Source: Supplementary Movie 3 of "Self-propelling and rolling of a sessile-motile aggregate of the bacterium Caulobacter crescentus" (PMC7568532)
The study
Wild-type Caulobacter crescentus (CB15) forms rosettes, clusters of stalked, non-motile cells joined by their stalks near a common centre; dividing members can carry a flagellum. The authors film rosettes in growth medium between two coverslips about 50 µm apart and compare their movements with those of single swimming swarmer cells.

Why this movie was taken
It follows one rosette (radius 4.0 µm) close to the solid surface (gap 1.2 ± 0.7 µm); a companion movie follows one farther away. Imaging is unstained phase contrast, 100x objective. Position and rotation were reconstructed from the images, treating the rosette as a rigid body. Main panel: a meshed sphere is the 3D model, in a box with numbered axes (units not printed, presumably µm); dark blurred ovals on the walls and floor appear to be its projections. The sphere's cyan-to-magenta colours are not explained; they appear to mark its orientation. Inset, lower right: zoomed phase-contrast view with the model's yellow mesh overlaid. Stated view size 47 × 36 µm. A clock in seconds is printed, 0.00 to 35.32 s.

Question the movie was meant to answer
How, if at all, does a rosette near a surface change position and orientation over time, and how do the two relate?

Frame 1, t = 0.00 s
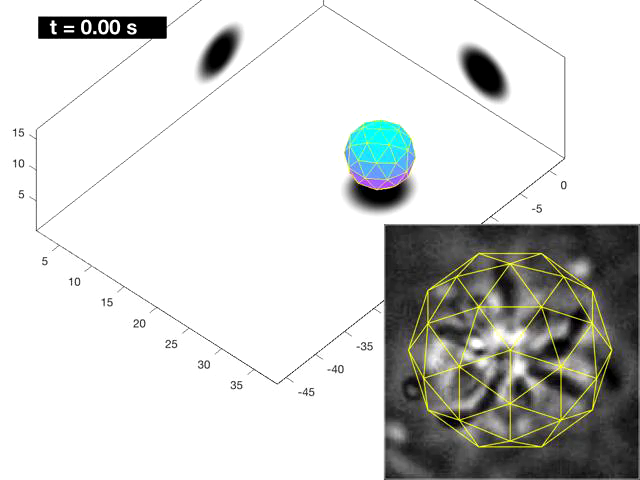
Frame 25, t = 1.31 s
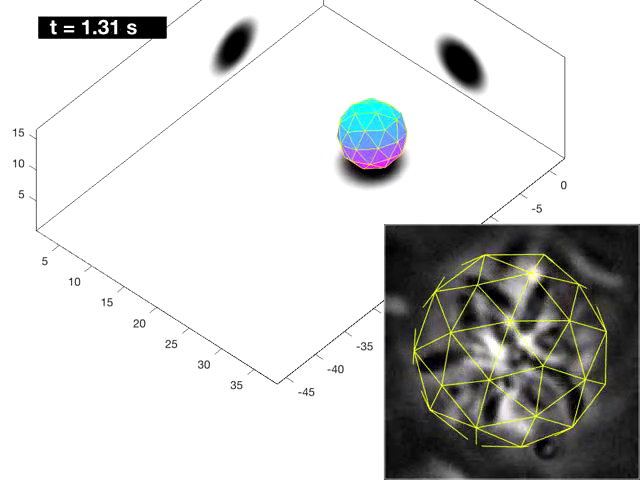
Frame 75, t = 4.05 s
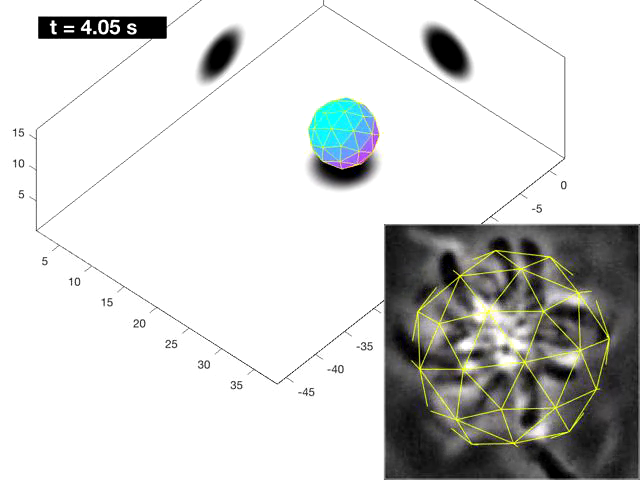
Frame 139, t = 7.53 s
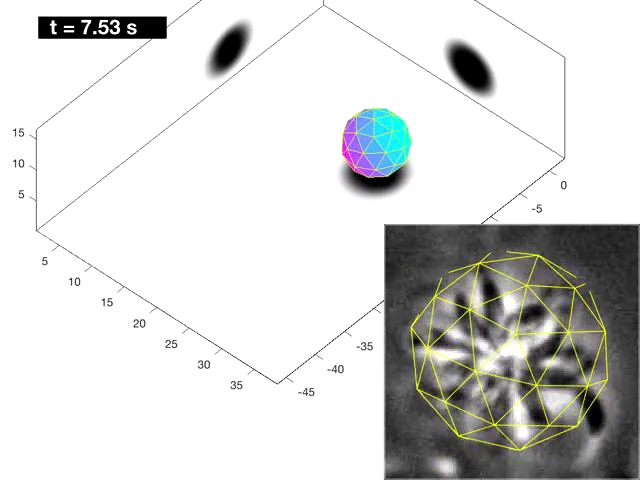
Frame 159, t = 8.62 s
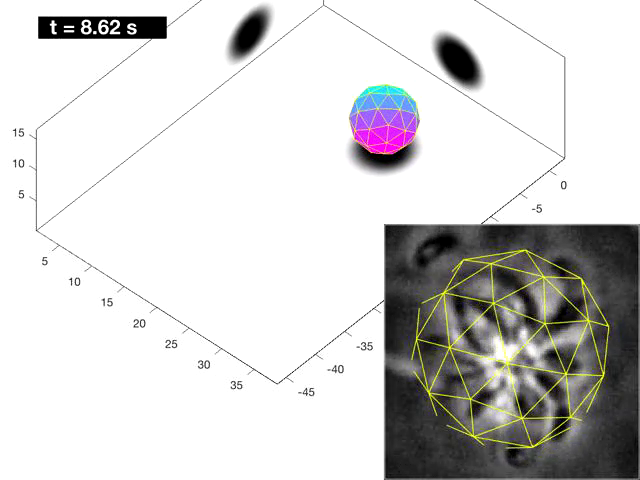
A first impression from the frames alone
Spin stays counterclockwise after the colony has turned over. Seen: the bodies spin counterclockwise when one side of the model faces up (early frames, 14-15 s) and again near 26-28 s when the opposite side faces the viewer. Reasoning: a torque fixed in the body, carried through an overturn about a horizontal axis, would appear reversed. Inference: something outside the body may set the sense, most simply handed flagellar rotation interacting with the wall, as in near-surface circling of swimming bacteria. Changing motor activity could fake this in one rosette.

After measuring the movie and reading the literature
Steady spin; claimed overturn not shown
One bacterial rosette near glass spins mostly counterclockwise, but around 26-27 s, where the drawn model shows it turned over, the live image matches a face seen at 18-23 s, so this movie does not show that the spin survives an overturn.

A Caulobacter rosette near glass is moved by flagella on its dividing members. The first reader saw it spin counterclockwise both before and after the model's marked pole turned over, and reasoned that a torque fixed in the body would have appeared reversed. The test this needs, an orientation tied to the cells through an overturn, could not be made: the drawn orientation is unreliable over seconds and I could not rebuild the true one.

The spin is real. The model's orientation, recovered in all 325 kept frames, turns counterclockwise in 84% of intervals, including 29 of 29 with the pole well down, though these are just two episodes. The cells themselves agree (r = 0.97 in the 218 well-matched of 324 intervals). The sense lasts longer than randomised blocks allow (0 of 800), with short clockwise spells.

The overturn is not shown. In 5 of 29 inverted frames, 26.38-26.82 s, the cells repeat a view from about 18 s unmirrored, at up to 0.71 against 0.21 ± 0.05 for distant pairs, although the model claims about 149 degrees of tilt. Movie 2, the same recording without mesh lines, also gives 5 of 29. Over twelve recurring views, the model tilt is no better than shuffled times. Accumulated error from summing frame-to-frame PIV rotations is my inference; the SI gives the PIV step.

Against this reading, 24 of 29 inverted frames have no upright match. From 24.5 to 26.0 s the view matches nothing earlier, and 26-28 s does not match 0-15 s. A real overturn there, or a full roll between matching views, is not excluded. No rescaling repairs the model.

What sets the sense is untested. Steady counterclockwise spin appears in neither of two other rosettes: Movie 7 is mostly clockwise with reversals, Movie 4 has no steady sense. In Movie 7, 66 of 68 red intervals spin clockwise and 28 of 37 blue spin counterclockwise, as the paper's rule says, but motor labels partly came from rotation direction. The paper already states that motor direction and wall together give the circulation sense.

Verdict: for this one rosette the spin is confirmed. At the 26-27 s moment the reader relied on, the overturn is contradicted by the cells; whether one happened shortly before is open. What remains is a caution against using this movie's drawn orientation as a body frame over many seconds.

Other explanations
1) Wall plus motor direction (paper's rule), 55%. For: SI simulations with radial and orthoradial flagella end in the same circulation sense. In Movie 7, 66 of 68 red (CCW motor) intervals spin clockwise and 28 of 37 blue spin counterclockwise. Against: the blue fraction falls to 61% of 46 at a looser threshold, the labels partly come from rotation direction, and an 8 s run is long beside motor durations peaking near 1 s.
2) Torque fixed in the body, same face mostly up, 30%. For: the same views recur unmirrored. Against: 24.5-26.0 s shows a view not seen before; the rosette also rolls.
3) Fixed lab sense set by the wall whatever the motor does, 5%. For: lab resultant 0.47 against 0.18 in the model body frame, beyond randomised blocks (0 of 800 for lab; lab-minus-body p at most 0.0025). Against: the body frame is the drifting one; Movie 7 is mostly clockwise.
4) Motor reversal coinciding with an overturn, 10%. Not tested; no motor readout in Movie 3.

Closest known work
Nearest opened: PMC7568532, the source itself (most of the text and SI, all four main figures). Same: near-wall rosette circulation sense is tied to handed motor rotation and the wall. Different: it allows either sense by motor state and makes no overturn claim. Left as new: only a caution, that in this one movie the drawn orientation disagrees with the cells at 26.4-26.9 s.
Seen in search results only, not opened: PMC7834020 (H. pylori, motor direction inferred from surface hydrodynamics) and PMC9568603 (Caulobacter on beads). Lauga et al. 2006, cited in the peer review reply, not opened.

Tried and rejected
Plain icosphere mesh lost track after about 23 s; replaced. Rescaling rotations (horizontal 0-2.3x, vertical 1 or 1.3x) did not close the loops; the lowest p values (0.04, at horizontal 1.5-1.8x) come from a scan of many scales and still leave a 70 deg mean tilt. Mirrored views as a sign of overturn: none above 0.47 or 0.48 in Movie 2, but this is not evidence against overturning, as the imaged section lies below the centre and I have no positive control. Two of seven recurrences retested in Movie 2 were below the random 99.9th percentile of 0.51 (0.44 and 0.39). Movie 7's circle fit was reliable in 178 of 307 frames. Possible left-right flip of the display relative to the sample was not tested, so "counterclockwise" means as displayed.

